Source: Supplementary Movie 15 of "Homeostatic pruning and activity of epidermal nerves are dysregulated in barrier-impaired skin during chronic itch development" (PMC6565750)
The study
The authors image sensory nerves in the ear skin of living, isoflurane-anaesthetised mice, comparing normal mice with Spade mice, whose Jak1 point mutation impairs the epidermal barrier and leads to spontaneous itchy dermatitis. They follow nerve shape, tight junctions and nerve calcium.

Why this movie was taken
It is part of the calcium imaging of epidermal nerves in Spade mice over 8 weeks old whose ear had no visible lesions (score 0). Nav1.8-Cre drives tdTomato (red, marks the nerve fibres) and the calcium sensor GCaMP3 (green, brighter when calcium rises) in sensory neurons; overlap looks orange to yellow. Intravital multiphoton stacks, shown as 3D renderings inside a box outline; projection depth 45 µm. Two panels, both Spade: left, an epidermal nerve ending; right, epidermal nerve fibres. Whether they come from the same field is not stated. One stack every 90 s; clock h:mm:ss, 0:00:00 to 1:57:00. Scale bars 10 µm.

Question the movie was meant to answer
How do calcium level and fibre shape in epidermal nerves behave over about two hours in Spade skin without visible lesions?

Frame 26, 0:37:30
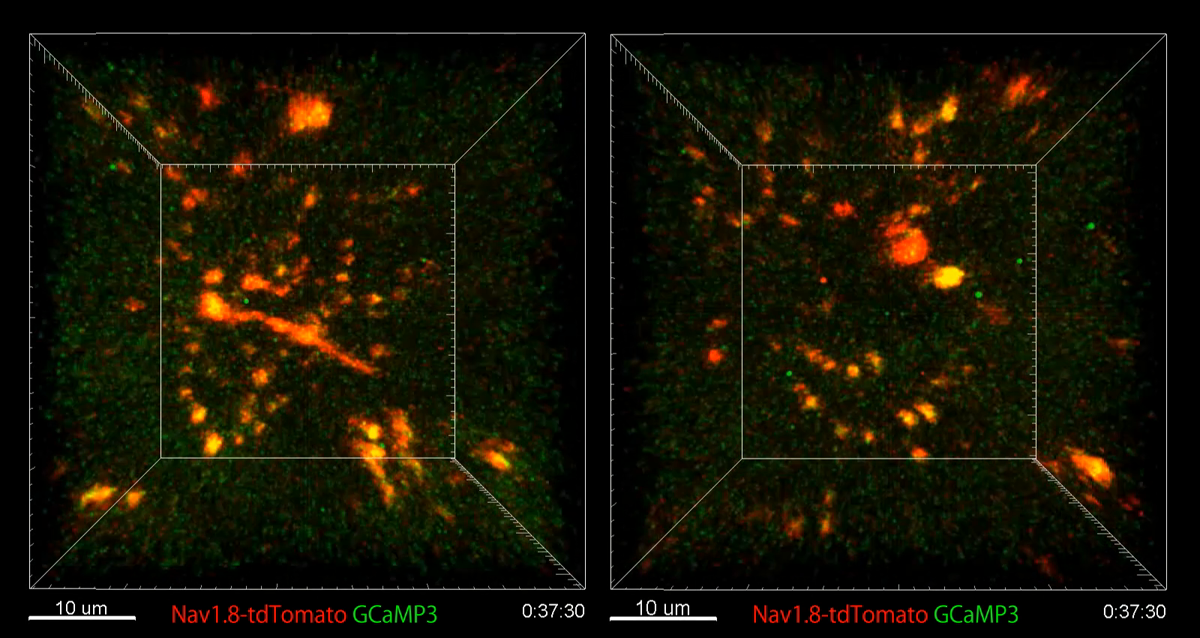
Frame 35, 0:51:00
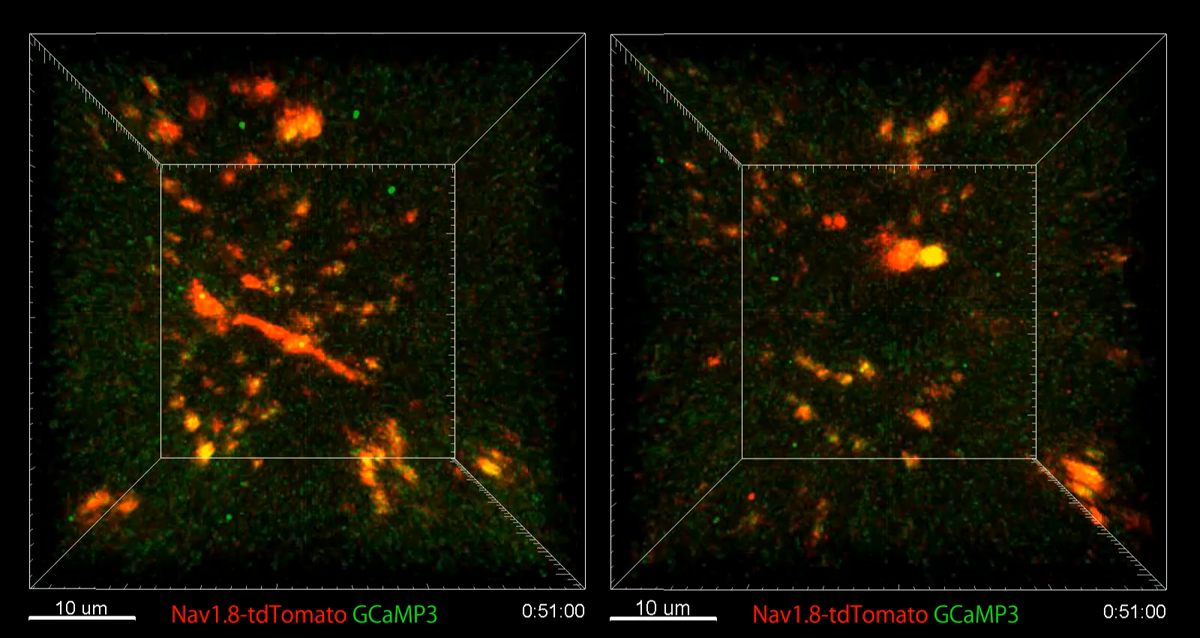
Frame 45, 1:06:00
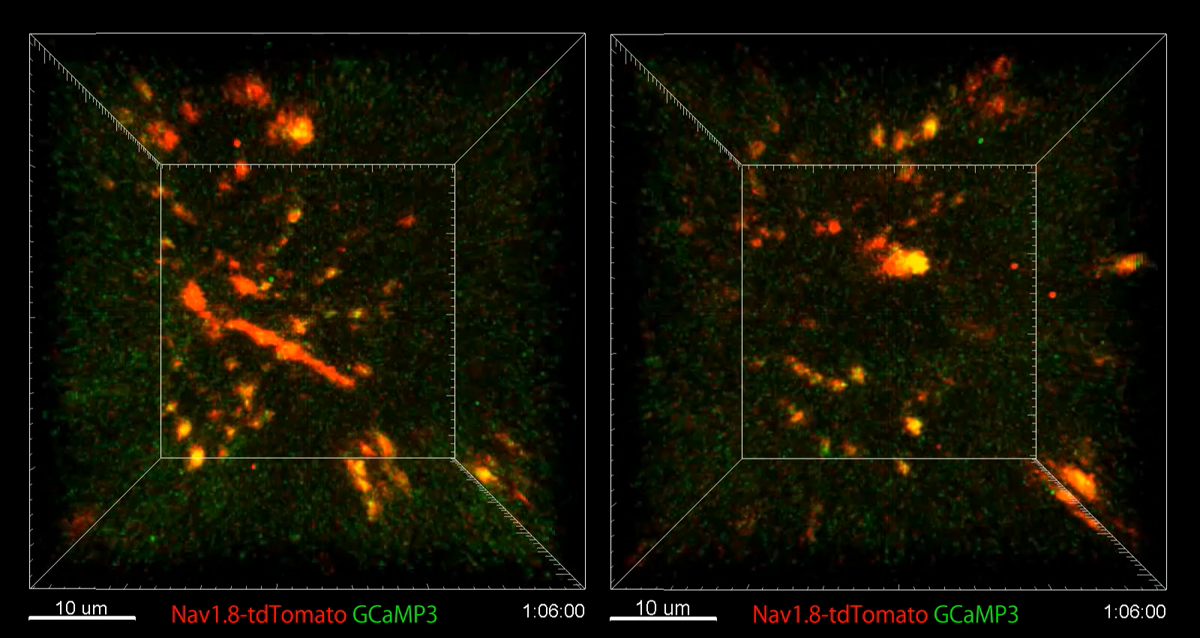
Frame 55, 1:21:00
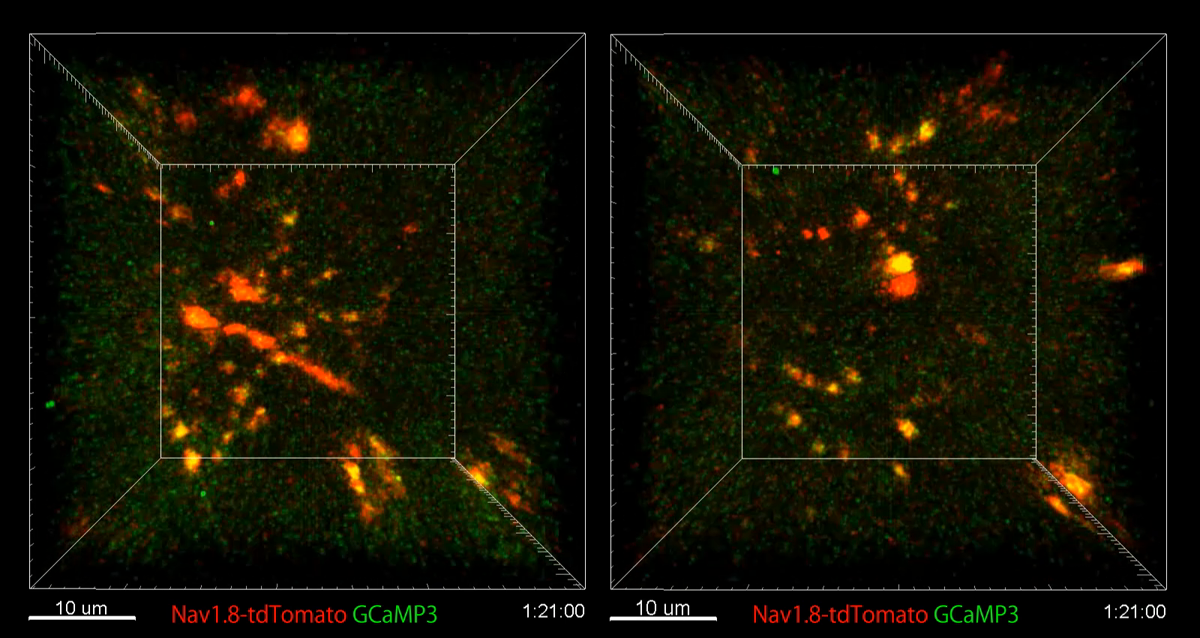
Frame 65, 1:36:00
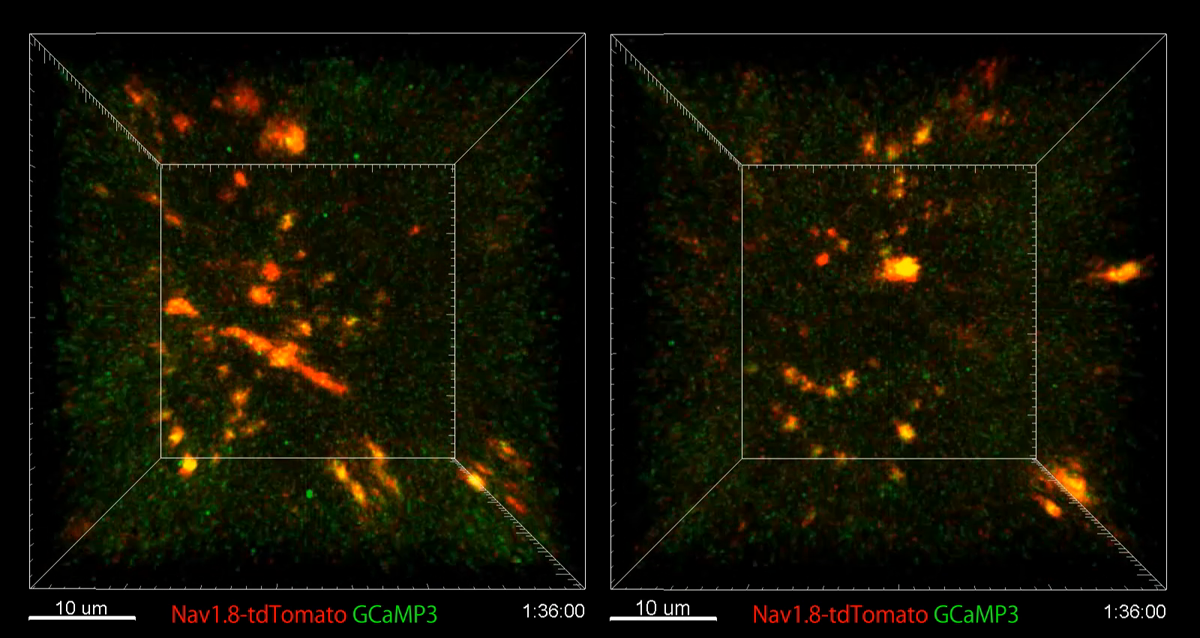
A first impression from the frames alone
An apparently isolated nerve segment keeps producing reversible calcium rises, including its largest. Frames: from about 0:31:30 the shaft no longer visibly meets the beaded fibres, and the gap lasts to 1:57:00. Brief rises that return to baseline continue, with the strongest at 1:12:00, and tdTomato in the shaft persists. Established: calcium overload in a dying axon would be expected to be sustained and followed by fragmentation. Inference: either a sub-resolution link remains, or a pruned segment stays excitable and clears calcium for over an hour. The second would mean that activity in pruned endings need not reach the spinal cord as itch or pain.

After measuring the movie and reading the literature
Flashing itch-nerve twig may not be cut off
In one skin nerve twig, calcium keeps rising and falling after a side fibre is lost, but deeper pictures of the same spot show the twig meeting a nerve trunk missing from this movie, so it is more likely a live nerve tip than a cut-off piece, though the pictures cannot prove it.

What cannot be settled comes first: whether this nerve piece is physically cut. That needs raw z-stacks or bleaching across the join, and the one direct sign of continuity, calcium entering the trunk, was absent in 5 of 5 events.

The first reader's observation holds. A smooth red shaft with a bulb loses its visible link to beaded fibres at frames 22-25, and the link is absent in 55 of 55 later frames. A calcium-bright knot sits at the junction just before, as the paper describes for pruning. Afterwards the bulb shows 8 brief rises in 57 frames; 4 also reach the shaft segment nearest the gap. Two bead groups show none in 79 frames. Frame 49 is the largest in 2 of 4 segments and ties in the other two. The rate before the gap, 1 event in 22 frames, is not significantly different. Bulb and shaft persist to 1:57:00.

The step to 'isolated' does not follow. Movie 15 is a 45 um rendering. Movie 14 shows the same nerve to 75 um, and there the shaft tip meets a trunk that Movie 15 lacks. Figure 6b shows the trunk beside the tip at the times of the rises. The tip-to-bead path falls to 69-87 after the break, while the tip-to-trunk path is 177 falling to 99. A chance test tempers this: just after the break only 1.9% of equally spaced bright pairs are as well linked, but later blocks give 8-21%, no better than overlap could give. The side view also puts the event roughly 12 um above the thick nerve. An earlier argument of mine, that bulb and shaft brighten together across a dark gap, rests on two frames, only one clearly dark, and I no longer rely on it.

I judge an attached ending that lost a neighbouring branch most likely, about 65%; a severed but active piece about 24%; another hidden route about 9%. These are inferences about one nerve. Cause and mechanism of the rises were not tested.

The rises are in the paper: Figure 6b uses this nerve at 58.5, 64.5 and 72 min. The paper does not say that they follow the loss of a branch. Survival for 85 min would not itself be odd for a cut axon, since cultured sensory axons fragment after about 4-6 h. What is left as new is a timing note on a single nerve.

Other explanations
(a) Severed segment that still makes and clears calcium rises: about 24%. For: gap to the beads lasts in 55 of 55 frames; 0 of 5 events enter the trunk; the tip-trunk link dims to chance level. Against: link above chance just after the gap; trunk next to the tip in two renderings; no fragmentation in 85 min, whereas a Spade offcut in Movie 9 went from intact at 0:20 to beaded by 0:50 (one case).
(b) Attached by another route (bulb end or mid-shaft side branch), trunk merely overlapping: about 9%. Consistent with a silent trunk; no route was traced.
(c) Rises are noise, focus or motion: about 2%. Against: 0 of 79 control frames in each of two groups, and the same frames rise in Movie 14.
(d) The gap to the beads is only drift out of the 45 um volume: unlikely, since that link is also lost in the 75 um rendering. This bears on the gap and is not an alternative to (a)-(c).

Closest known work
Nearest, opened: PMC6565750 (source). Same nerve, same repetitive rises, treated as an ending. Left as new: only that 8 rises follow loss of a neighbouring branch, in one nerve; isolation is unproven.
PMC8612704 (opened passages): cultured mouse sensory axons fragment about 4-6 h after injury, with calcium influx before membrane failure. A cut axon looking intact for 85 min would not be remarkable; repetitive reversible rises are not described in the passages read.
PMC8973397 (opened, but passages returned were abstract and references): calcium rise just before fragmentation in cut DRG axons in vitro.
PMC6399429, PMC3780720, PMC9856751: listing only, not opened.

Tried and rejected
Drift, focus, red-channel change and green saturation as the source of the main rises: rejected. 
More frequent rises after the branch loss: not shown (1 in 22 v 8 in 57 frames, p = 0.43). 
Rises starting at the bulb: not shown (4 of 8 bulb events also distal, 2 distal events without bulb, 90 s sampling). 
Synchrony across a dark gap as proof of coupling: rejected, rests on frames 64 and 68. 
Calcium entering the trunk: 0 of 5. Junction signal at frames 15-17 in Movie 14 belongs to the branch loss. 
Depth from the side view: does not trace a join. Parallax: considered, not attempted. 
Literature searches found no report of repetitive reversible rises in a severed mammalian skin ending; titles and abstracts of open papers only.

